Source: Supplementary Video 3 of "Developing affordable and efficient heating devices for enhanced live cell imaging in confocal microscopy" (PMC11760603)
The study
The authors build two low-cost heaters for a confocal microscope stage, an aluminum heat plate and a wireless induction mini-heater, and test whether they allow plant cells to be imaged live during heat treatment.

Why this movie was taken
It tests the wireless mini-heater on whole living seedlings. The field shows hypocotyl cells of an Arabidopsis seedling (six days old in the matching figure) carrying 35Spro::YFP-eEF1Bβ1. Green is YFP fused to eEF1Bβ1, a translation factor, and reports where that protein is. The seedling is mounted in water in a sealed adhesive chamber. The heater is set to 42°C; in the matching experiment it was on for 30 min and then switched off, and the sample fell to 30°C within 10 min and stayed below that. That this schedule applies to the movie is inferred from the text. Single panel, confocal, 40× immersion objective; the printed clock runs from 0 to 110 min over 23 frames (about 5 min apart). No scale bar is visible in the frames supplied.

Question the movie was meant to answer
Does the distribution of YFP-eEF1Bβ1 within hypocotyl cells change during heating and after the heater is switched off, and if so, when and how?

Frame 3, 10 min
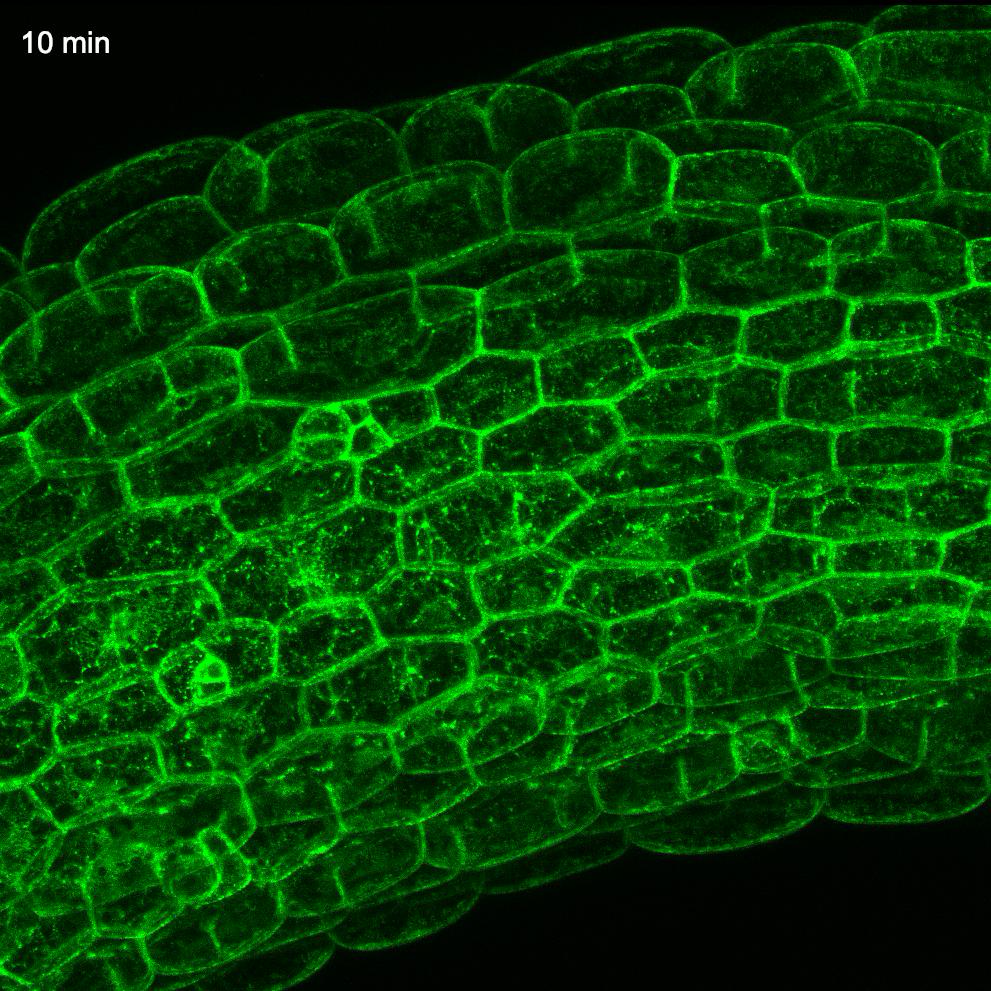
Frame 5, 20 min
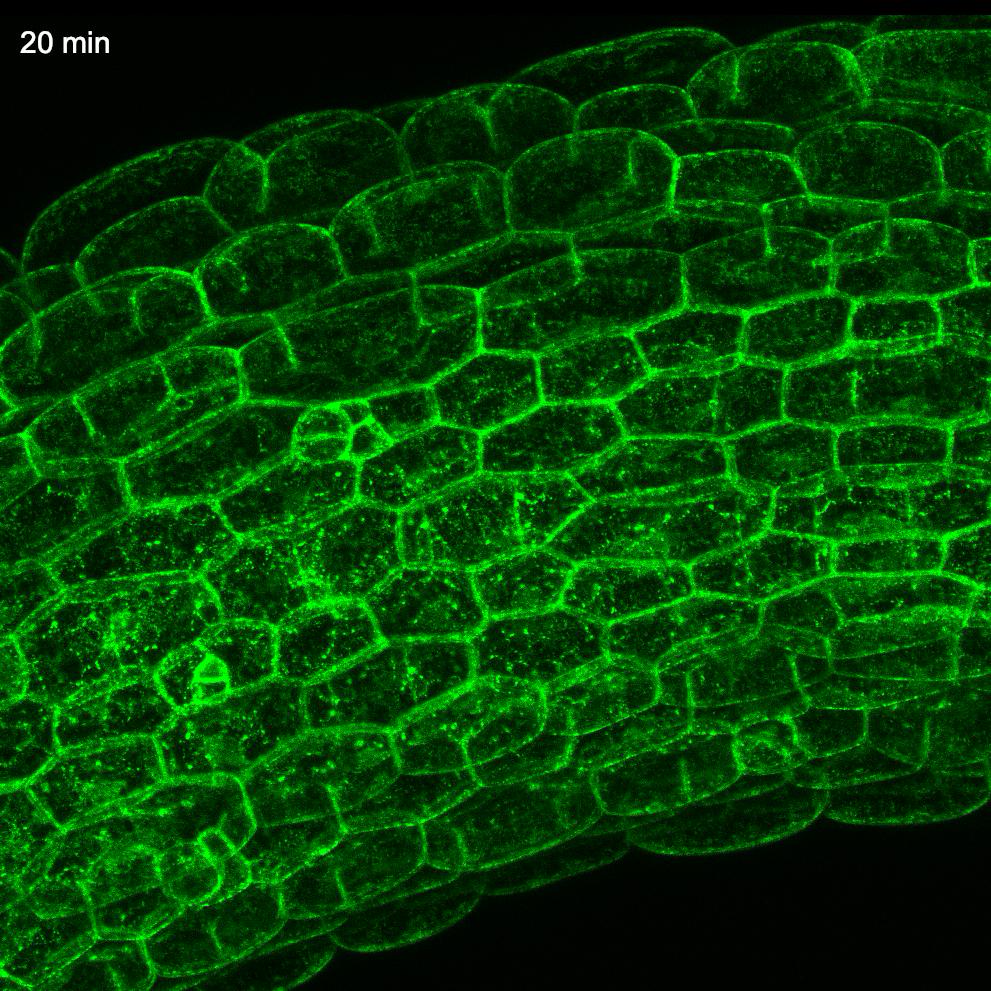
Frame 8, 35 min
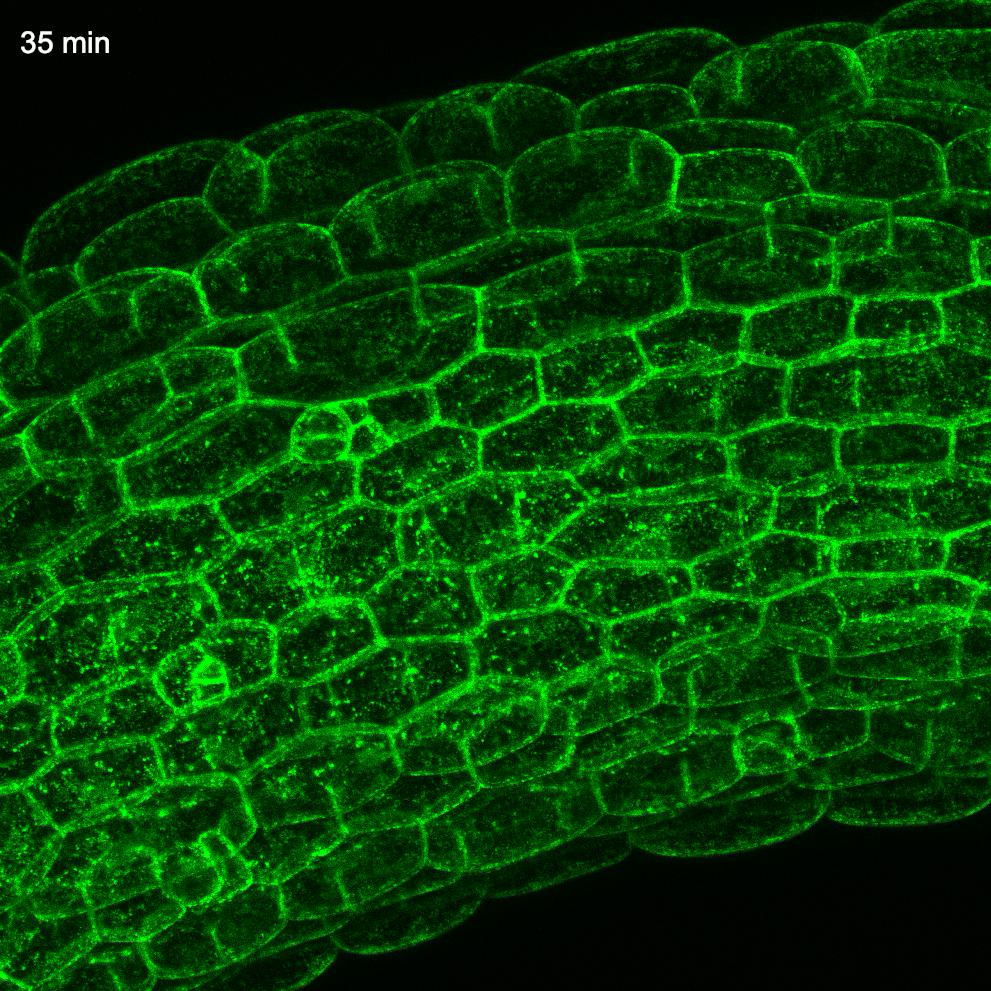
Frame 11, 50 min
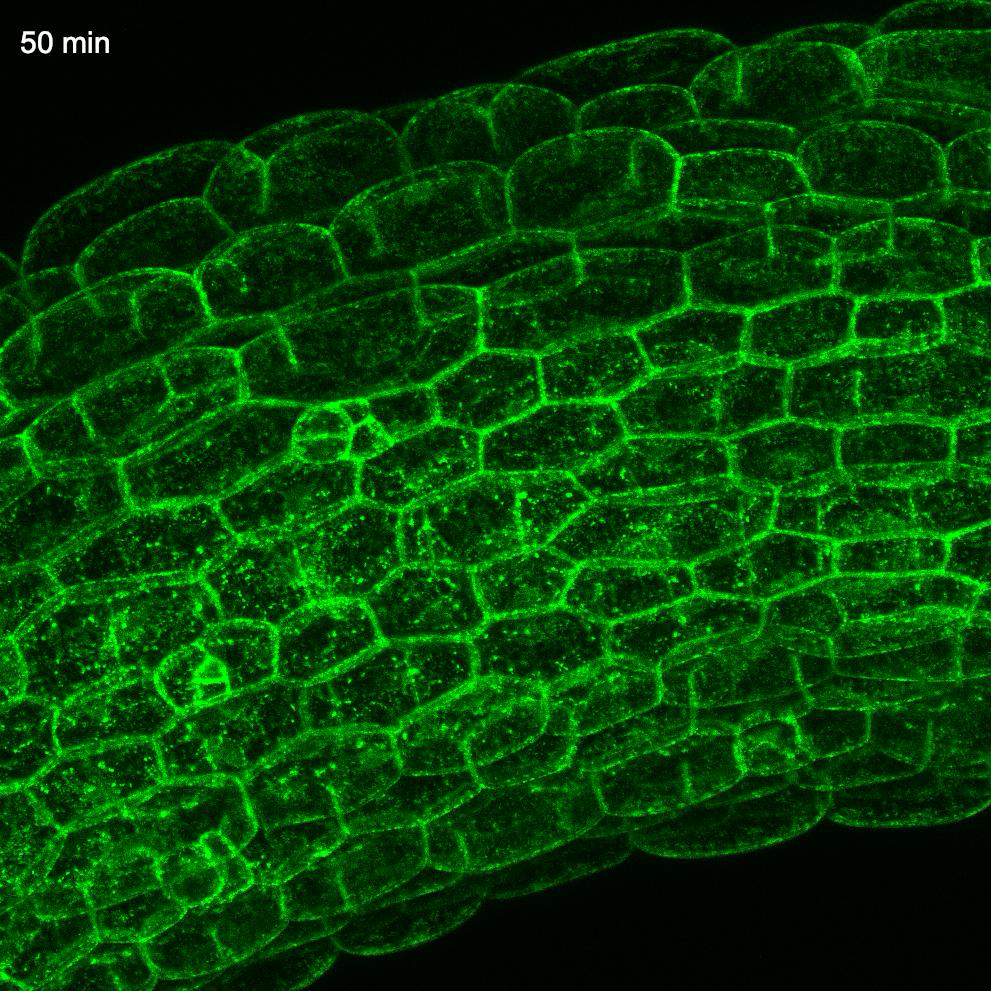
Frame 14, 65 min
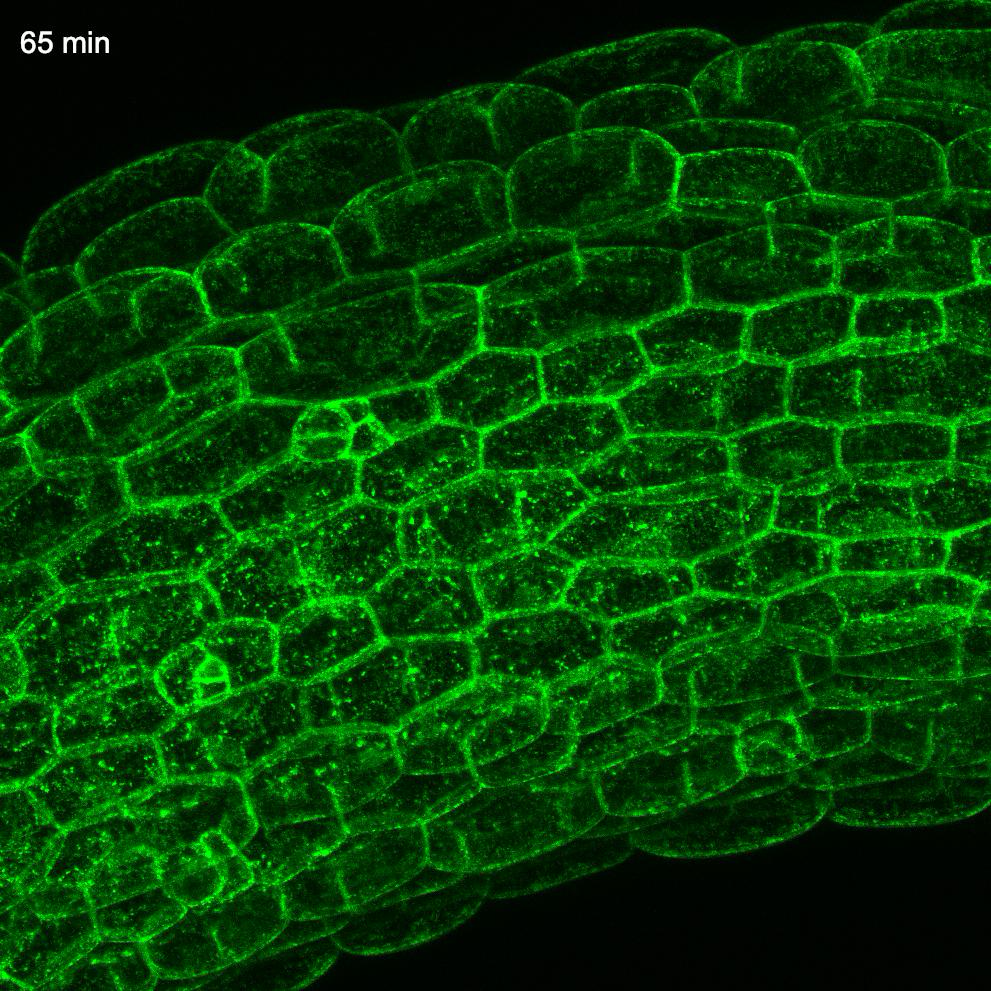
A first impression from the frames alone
The cells become almost motionless yet keep full outlines: a living arrest or a heat-fixed state?. Frames: after the first 10 min, strands do not re-form, foci hold their sites, and hazy cytoplasmic patches keep their place for about 100 min, while cells neither pull away from their walls nor lose border signal. Established: streaming and strand remodelling need ATP and actomyosin. Inference: this could be a reversible heat-induced gelling or energy saving state, actin damage, or dead cells whose proteins are coagulated in place. Intact outlines do not separate these. If cells are alive, the stillness lasting long after the inferred heater-off time would be notable; if dead, the apparent lack of recovery says nothing about granule clearance.

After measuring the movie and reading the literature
Heated plant cells freeze internally, stay frozen
In one heated Arabidopsis seedling the contents of all 112 measured stem-cell regions stopped rearranging, at the 5-minute scale, within about 15 minutes and did not clearly resume after the presumed heater-off time, but nothing in the movie tests whether the cells were alive or whether heat was the cause.

What cannot be settled comes first. This is one seedling, with no viability stain, no unheated match and one frame per 5 min. Whether the cells are alive, and whether heat itself is the cause, is untested.

What is seen is clear. A plant cell normally reshuffles its cytoplasm. Here I outlined 112 cell-interior regions and compared their fine pattern between frames. Only 7/112 match at r>=0.7 across the first 5 min; 106/112 across 5-10 min; 112/112 across 10-15 min and in four later pairs tested, with 111/112 for the last pair. From 40 to 110 min all 112 still match, against a displaced maximum of 0.50. Strands seen at 0 min do not return, and 70% of foci are refound within 2 px after 70 min, 2-3% by chance.

The first reader's start at frame 3 is slightly early: only 92/112 match from 10 to 110 min, and foci grow until about 25-30 min. Between consecutive frames 16-41% of foci are not refound, and I did not test whether some move. Small dips in similarity look like focus.

Heat is the likely cause, by inference. A hypocotyl at 36°C, also sampled every 5 min, keeps moving nuclei and its coarse pattern falls to 0.62-0.77 over 70 min, against 0.95-0.98 here. But marker, heater, chamber and optical plane differ. The 42°C protoplast settles only partly in 10 min, so none of three other movies is a true repeat.

Alive or dead? Outlines hold (strain at most 0.16% from frame 7) and lumens do not refill. Cultured tobacco cells killed at 40-55°C show protoplast shrinkage, and fixation without shrinkage is attributed to 85°C (PMC8117276), which argues against literal heat-fixing. Yet that paper scored 40°C cells at 6 and 24 h, later than this movie. Seedlings largely stay PI-negative after 45°C for 2 h. Against life: no movement or granule clearance in 75 min, and a small background rise that could be leakage. I lean towards living, about 60:40.

The paper reports granule number and size persisting and blames lingering 29°C (Fig. 4); Supplementary Fig. 4 shows separate specimens and cannot show motion. I found no motility or viability analysis. The finding therefore mainly cautions against reading the recovery phase as slow granule clearance alone. Heat-stopped streaming is, from memory, classical, and not retrieved. Viability dye and second-scale imaging would decide.

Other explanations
1. Dying or dead cells (about 35% overall). For: no movement or granule clearance for 75 min after heating; in tobacco BY-2 cells, heat shock at 40-55°C can cause necrosis with instant membrane permeabilization and ATP loss (PMC8117276); background below the tissue rises from about 3.4 to 4.5 grey levels after frame 7, possible leakage or optics; water-bath seedlings of this line look dimmer with fewer visible foci at 90-120 min of 42°C, cause unknown. Against: 40-55°C death there goes with protoplast shrinkage, not seen here (strain at most 0.16%, no retraction by eye), although that paper scored 40°C cells at 6 and 24 h, later than this movie; most wild-type seedlings were PI-negative after 45°C for 2 h.
2. Cells literally heat-fixed (about 5%, part of rival 1). That paper attributes fixation without shrinkage to 85°C, not 40-55°C, which speaks against it here.
3. Mounting, hypoxia or sealed chamber (about 12%). For: HybriWell in water, no unheated control. Against: onset within 10-15 min; 36°C seedlings in water keep changing.
4. Unlabelled or sub-5-min streaming around anchored foci (about 8%). Against: strands, haze and fine texture are also still. Not excluded.
5. Duplicate frames: rejected.
6. Authors' view, granules persist because of lingering 29°C: explains number, not fixed position; compatible.

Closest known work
Nearest opened: PMC8117276: heat shock at 40-55°C in tobacco BY-2 culture causes necrosis with ATP loss, membrane permeabilization and protoplast shrinkage; contents are fixed without shrinkage only at 85°C. Same: heat, intracellular state. Differs: suspension cells, death stains, no motility tracking in the passages read. Left as new: only the measured lack of rearrangement in intact hypocotyl over 75 min after heating.
PMC7396158 (opened): Arabidopsis root heat-shock granules at 37°C meet and fuse, 30 s imaging; granules there move.
PMC12205081 (opened): FUST1 condensates in 2 min at 37°C; survival at 45°C for 2 h; no motility.
PMC11760603 (source, opened): granule persistence, same movie.
Abstract only: PMC4591342 (streaming 0.6-1.5 µm/s, N. benthamiana); PMC10312499 (condensation fluidizes cytoplasm, a check, opposite to gelling).
Recalled, not retrieved: classical use of heat-stopped protoplasmic streaming as a plant heat-injury measure; a lead, not a test. No open paper found measuring it in Arabidopsis hypocotyl.

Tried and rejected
First correlation script returned nothing, rerun as a check. Fine-texture comparison across movies is biased by noise, so coarse-band lag decay was used. Correlation dips tested as returning motion and attributed to focus; a small real movement there is not excluded. Shrinkage sought and not found, but with no positive control. Leakage ambiguous. Automated nucleus matching in Video 2 may mismatch; the crop supports it for a few nuclei only. Stillness from frame 3 was narrowed to about frame 4 because 3-23 reached only 92/112. My earlier 45% share for lethal damage or heat-fixation was lowered to 40% after reading PMC8117276 (fixation needs 85°C).

